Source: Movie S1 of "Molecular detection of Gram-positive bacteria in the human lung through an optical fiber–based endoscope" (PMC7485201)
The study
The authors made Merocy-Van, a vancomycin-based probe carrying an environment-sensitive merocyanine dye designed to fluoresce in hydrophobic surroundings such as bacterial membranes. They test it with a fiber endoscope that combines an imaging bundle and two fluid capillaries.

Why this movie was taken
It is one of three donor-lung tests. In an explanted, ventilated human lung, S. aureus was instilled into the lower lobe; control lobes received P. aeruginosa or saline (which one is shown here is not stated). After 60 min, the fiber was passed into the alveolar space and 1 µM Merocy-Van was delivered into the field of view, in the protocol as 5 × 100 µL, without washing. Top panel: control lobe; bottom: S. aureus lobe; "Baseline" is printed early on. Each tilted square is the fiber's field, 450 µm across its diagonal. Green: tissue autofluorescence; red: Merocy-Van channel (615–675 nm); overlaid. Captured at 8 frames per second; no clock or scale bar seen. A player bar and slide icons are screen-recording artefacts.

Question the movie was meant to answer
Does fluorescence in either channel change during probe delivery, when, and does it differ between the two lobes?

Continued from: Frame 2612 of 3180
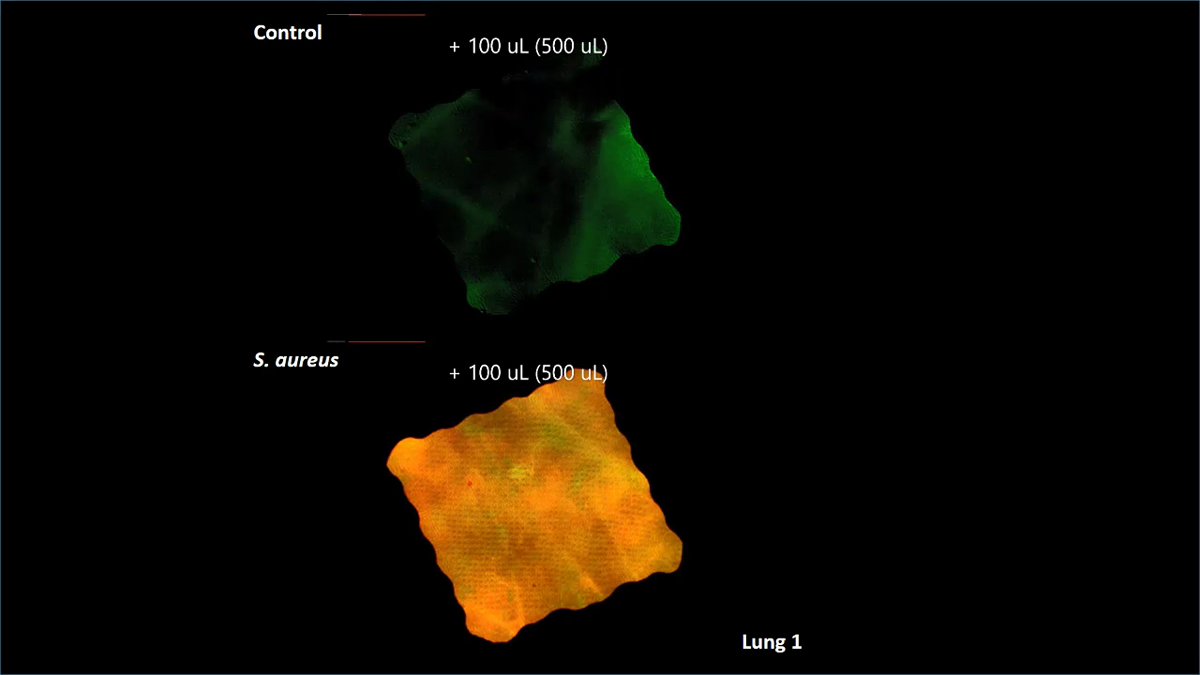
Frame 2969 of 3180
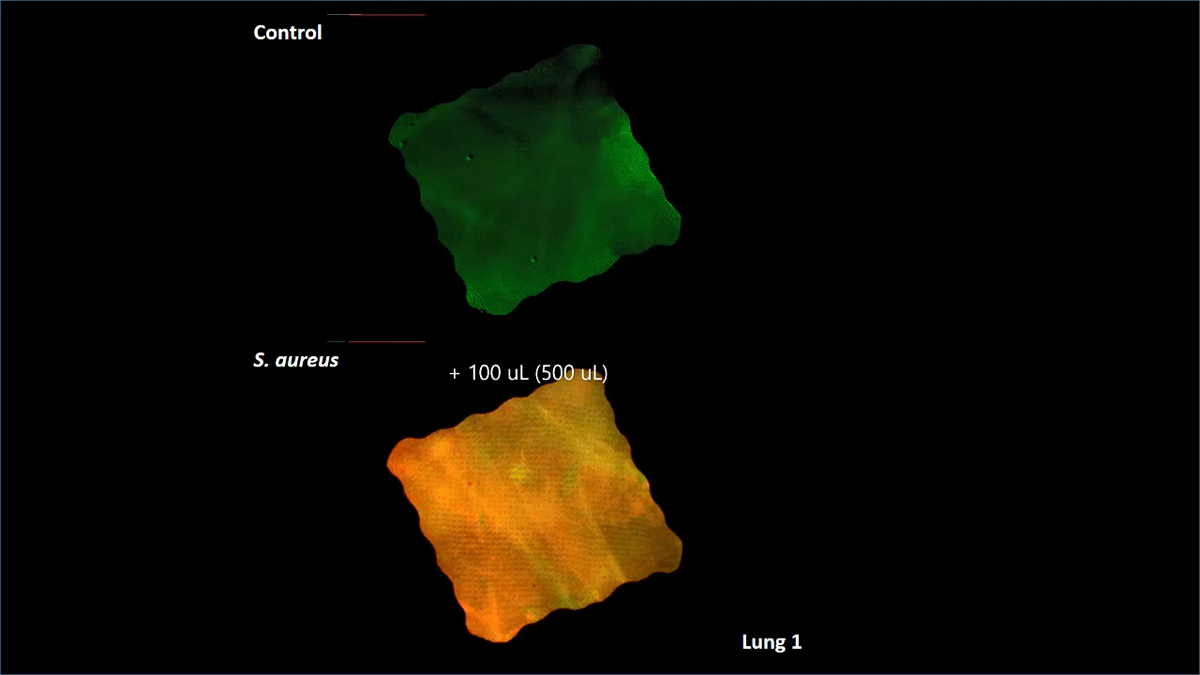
The S. aureus lobe gains Merocy-Van signal under its fifth marked dose, brightens sharply, then loses part of the haze. It first crept up by about 6%, then rose quickly in both channels, as small dark spots, probably bubbles or debris, appeared among the strands and about half the field reached the display ceiling. Afterwards the haze thinned by about a quarter within some 50 frames, most on the side where autofluorescence now shows through, and long elastin strands sharpened in roughly their old positions. Bleaching would not explain the rise or these uneven losses. Dye-bearing fluid, mucus or deeper tissue probably moved toward and then away from the tip, so some of the earlier signal came from mobile or out-of-focus material rather than the strands. Substantial signal remains, but bound bacteria and retained dye still look alike.

The control lobe regained part of its autofluorescence early, without clear Merocy-Van signal. Its 500 µL label then left and the picture stopped changing altogether, so the recording has evidently ended and its last image is being held. The rest of this stretch is no control, and the missing further drop says nothing about ventilation.

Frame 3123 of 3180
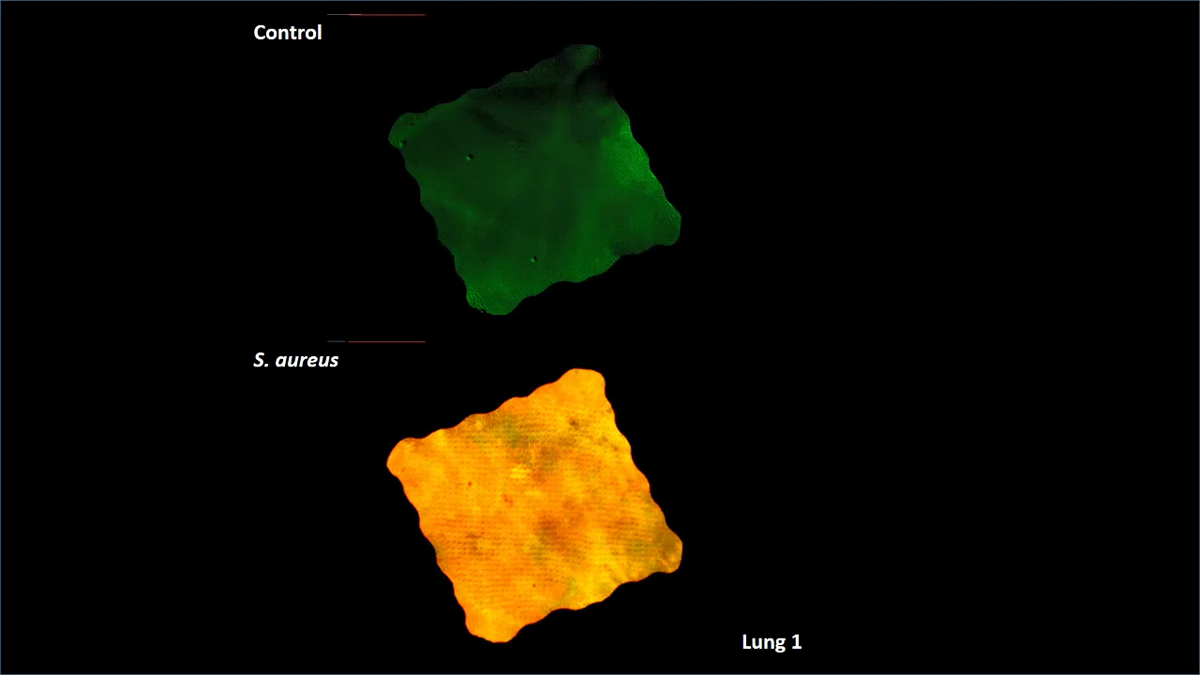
The S. aureus lobe quickly regains its bright Merocy-Van haze, so most of the probe lost from view earlier probably stayed nearby rather than being washed away or bleached. The steep rise came first, in both channels, and replaced the long elastin strands with a patchy, mottled layer. Brightening then slowed to a plateau with only small local shifts, and the field dimmed very slightly as the label left, after which the picture is all but still and the recording has probably ended.

Strands disappearing as both channels rise fits dye-bearing fluid, mucus or deeper tissue returning to the tip better than fresh binding to fixed sites. Late fifth-dose dye could add to it. About half the field now sits at the display ceiling, so the plateau and the colour balance cannot be trusted as a true end level. The fall and return could be ventilation, pulsed injection or tip movement. Small dark specks, about 15 µm, that came and faded are probably bubbles or debris; bacteria remain unresolved.

The control panel is a held image, so it offers no live comparison here.

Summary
Merocy-Van couples vancomycin, which binds Gram-positive wall precursors, to a dye that brightens in hydrophobic surroundings. Bacteria in the alveolar space should therefore light up without washing. With no clock, times are frame numbers. The picture jumps at nearly every label change, so each panel is most likely a chain of separate recordings, one per dose, with unknown gaps.

At baseline (frame 1), both lobes showed autofluorescence, probably mostly elastin and collagen, and no distinct probe signal. In the S. aureus lobe, signal appeared between the strands about 200 frames into the first-dose recording (about 350) and rose steadily to the next label change. It climbed several times faster about 60–100 frames into the second and filled the field by about 985. The third (1478), fourth (2122) and fifth (2612) doses each gave a brief dip followed by a rise. The gains shrank until about 2800; then about half the field reached the display ceiling as the haze brightened, thinned (2969) and returned (3123).

The control lobe's tissue repeatedly moved toward and away from the fiber but never lit up broadly. Only a few tiny spots, about 5–13 µm, showed briefly in the probe channel (about 1537–1855). Its recording ended near 2650–2700, and its last image was held.

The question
Largely answered for what the images show. Merocy-Van signal rises across the field only in the S. aureus lobe, after the first dose (470, 617), most steeply after the second (1037), and by less after each later one. The control shows no broad probe signal up to the full marked dose (2612). Autofluorescence-channel changes in the control follow tissue movement; in the S. aureus lobe that channel also brightens, probably from spillover or moving material.

The two companion movies repeat the broad rise in the S. aureus lobe. The control stays dark in Lung 2, but in Lung 3 strands and patches of the control do light up locally. Some host tissue or material can therefore carry signal.

The cause is less certain. No bacterium-sized points were seen, whereas labelled S. aureus in human lung tissue has appeared as "twinkling" dots with another probe and fiber system [PMC5755507]. This control's local dye exposure is unverified. The difference favours S. aureus binding but does not prove it.

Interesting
1. Probe signal lay mainly between elastin strands, and the haze thinned and returned (2969, 3123). Much of the dye may sit in mobile airway fluid, mucus or loose bacteria. I am fairly confident about the mobility, not about the carrier. Washing, lavage microscopy and a vancomycin-blocked or non-binding dye would test it.

2. Mean display gains within the second, third and fourth recordings were about 77, 35 and 13 levels, and about 7 in the fifth before the late brightening. Supply probably limits the signal first, then binding sites. Few pixels were clipped before about 2800, so clipping alone does not explain the decline, but gaps between recordings and unknown display scaling do limit it. My confidence is moderate. Raw intensities, a dose series and a co-delivered inert dye would separate these, and the inert dye would also verify control exposure.

3. Control tissue moved with a period of about 150 frames, strongest as drops in autofluorescence (1825–2125 and 2311–2611) that, in the last recording, left faint strands in place. The controls of Lungs 2 and 3 move at nearly the same period. If the file plays at 30 frames per second, which I could not check, this is 12 breaths per minute, the rate used in another ventilated human lung study [PMC9951616]. I am fairly confident that breathing moves tissue across the fiber. Recording ventilator pressure alongside the images and pausing ventilation would test it.

